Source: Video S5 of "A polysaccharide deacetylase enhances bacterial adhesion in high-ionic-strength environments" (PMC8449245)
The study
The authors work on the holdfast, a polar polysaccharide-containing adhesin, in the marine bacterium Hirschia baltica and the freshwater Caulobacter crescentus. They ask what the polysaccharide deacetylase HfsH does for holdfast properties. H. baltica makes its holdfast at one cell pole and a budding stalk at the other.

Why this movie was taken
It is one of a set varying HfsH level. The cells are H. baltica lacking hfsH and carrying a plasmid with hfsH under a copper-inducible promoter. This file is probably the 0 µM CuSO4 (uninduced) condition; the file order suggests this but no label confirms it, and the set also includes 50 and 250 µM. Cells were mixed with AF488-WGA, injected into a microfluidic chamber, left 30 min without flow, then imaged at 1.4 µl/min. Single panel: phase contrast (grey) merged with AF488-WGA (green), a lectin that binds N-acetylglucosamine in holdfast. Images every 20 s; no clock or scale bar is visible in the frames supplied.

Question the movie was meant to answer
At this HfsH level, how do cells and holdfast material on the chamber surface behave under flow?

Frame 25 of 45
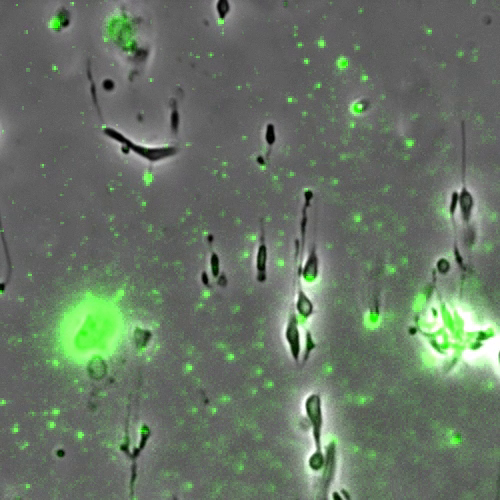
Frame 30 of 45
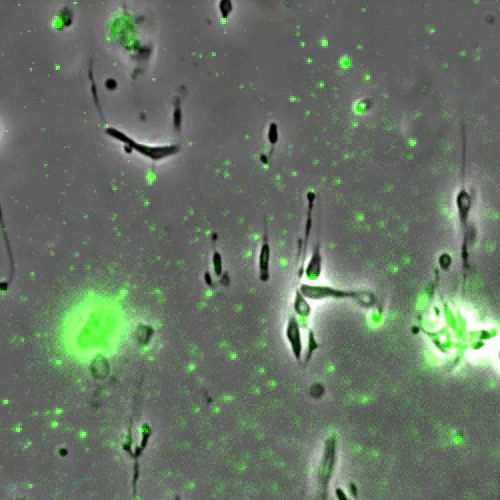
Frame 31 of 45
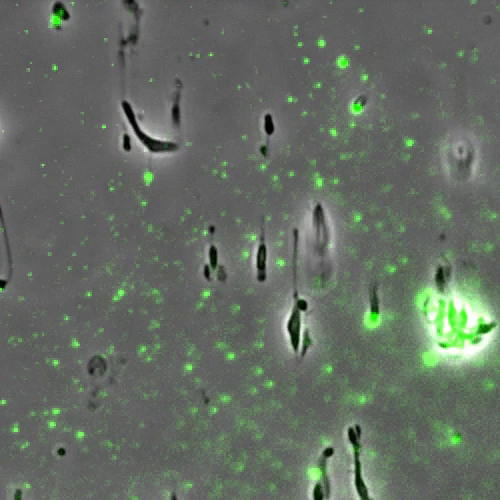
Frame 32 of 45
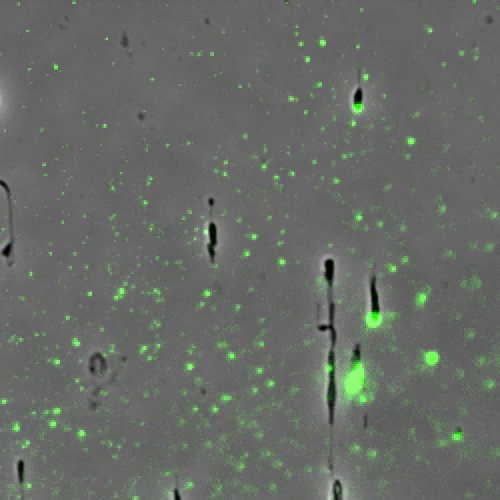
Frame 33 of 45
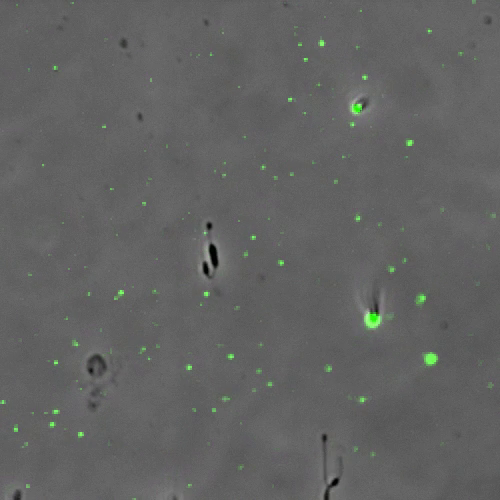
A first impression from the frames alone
A body lost with the halo leaves WGA spots where its upstream end had been: a missed candidate for cell-side failure. Seen: this body carries weak WGA on its upstream half, with two or three small WGA spots beside it, and it turned at frame 7 when the anchored cells swung into line. It disappears with the halo at frame 31. The spots remain in the same arrangement at frame 31 and can still be followed, dimmer, to the end. Inference: if one of these spots was its anchor, the link to the cell failed and the link to the surface held. That is opposite to most of the losses the notes could classify. The notes describe these spots only as possible halo residue or holdfast the halo had hidden, and do not connect them to this body.

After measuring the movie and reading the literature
Lost body was probably not anchored at spots
One dark body that washes away does leave glowing sugar spots where it had been, but the spots stayed fixed on the glass while the body slid past the brightest of them without turning, so they are more likely ordinary surface residue than its torn-off anchor.

Two tests that would settle this cannot be run: the halo hides spot A before frame 7, and no membrane label shows whether cell remnants sit on it. What follows concerns one body in one movie.

A holdfast can fail at the glass or where it joins the cell. The first reader proposed that this body, beside the large WGA halo, failed on the cell side, because WGA spots remain where its upstream end had been.

The bare observation holds. Body and halo are present in frame 30 and gone in frame 31; four of four nearby spots keep their arrangement and remain, dimmer, to the end. Spot A is unchanged as the body leaves (ratio 0.97; 181 other spots, median 0.96).

The proposed link fares badly. With frames registered on distant spots, A is fixed to about one pixel from frame 7, while the body jumps about 12 px downstream at frame 7 and creeps about 10 px more. The weak WGA on its upstream half is at A's fixed position; the body later slides off it. It shows no net turn: in six of six sharp frames the best angle is zero. Blurred frames 2-6 cannot exclude a passing tilt. Spots B, C and D were in place before the jump. A third of random points near the halo lie within 8 px of some spot.

Some measurements point the other way. Only 6% of random points lie so near a spot as bright as A, and A outlasts more than 90% of control spots, which were not matched for brightness. A stretching, unresolved thread from A therefore stays possible.

What held the body is untested. A faint strand from a Y-shaped cell pair upstream lines up with its tip and vanishes with both at frame 31, but the strand's bead does not follow the body. The halo stays still while the body steps downstream at frame 25, which weakens the halo as its holder.

For contrast, in the 50 uM movie one of two touching polar spots stays to the end after its cells leave at frames 31-32: one clear case, in one of three other movies.

The paper already states the general result, holdfast on the chamber that cannot anchor cells, and Figure 4D shows it. Shedding and filament rupture under flow are published for Caulobacter mutants.

Conclusion: the spots persist, but this body is not evidence for cell-side failure.

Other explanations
1. Thread from A: a stretching WGA thread joined A to the body and snapped at the cell or within the thread; about 15%. For: the tip recedes from 7 px upstream of A to about 5 px downstream, A is bright and long-lived. Against: no lengthening green link is resolved, and A passes from inside the body to beyond its tip.
2. A was shed earlier by this body and no longer held it; about 12%. Not testable, because A is hidden before f7.
3. Rigid pivot at A, as the note suggests; about 3%. Against: translation without net rotation. A brief turn in f2-6 cannot be excluded.
What held the body is a separate question, compatible with the best explanation. Strand from the Y pair, about 40%: aligned and lost in the same 20 s interval; against, its bead does not follow the body, and many nearby objects go in that interval. Halo gel, about 25%: both jump at f7 and go at f31; against, the halo is still across f24/25 (351.5 to 351.3) while the body moves 4 px. Otherwise unknown, or A.
Artefact: the 2-px frame jitter was removed by registering on distant spots; green saturation limits only f1-6 near A.

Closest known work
Nearest: PMC8449245 (source, opened): the same strain and movie set; states that holdfast stays on the chamber while cells are lost. It does not treat this body. PMC5362036 (opened, passages; Sprecher 2017): C. crescentus hfsK, hfsH and hfaB under flow shed holdfast, and hfsK filaments stretch and rupture; another species, clearly imaged. PMC6707917 (opened, passages): hfa anchor mutants make but shed holdfast. PMC3689610 (abstract only): holdfast spreading on glass. Wan 2013 known only through citations in these papers. Left as new: nothing general; only the tracking of one body past a fixed spot.

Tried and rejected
Pivot at A: against, from tracking and template rotation. Spot change on body loss: none beyond controls. Strand pulls the body: null, not claimed. Strand contrast against random field positions: 14-31% of controls were as dark in f1-30, because they included cells; replaced by parallel lines and the loss at f31. Body embedded in halo: they decouple at f25. Two scripts failed on an import. A search for tethered buds under flow found nothing relevant. Not run: brightness-matched controls for A's persistence.

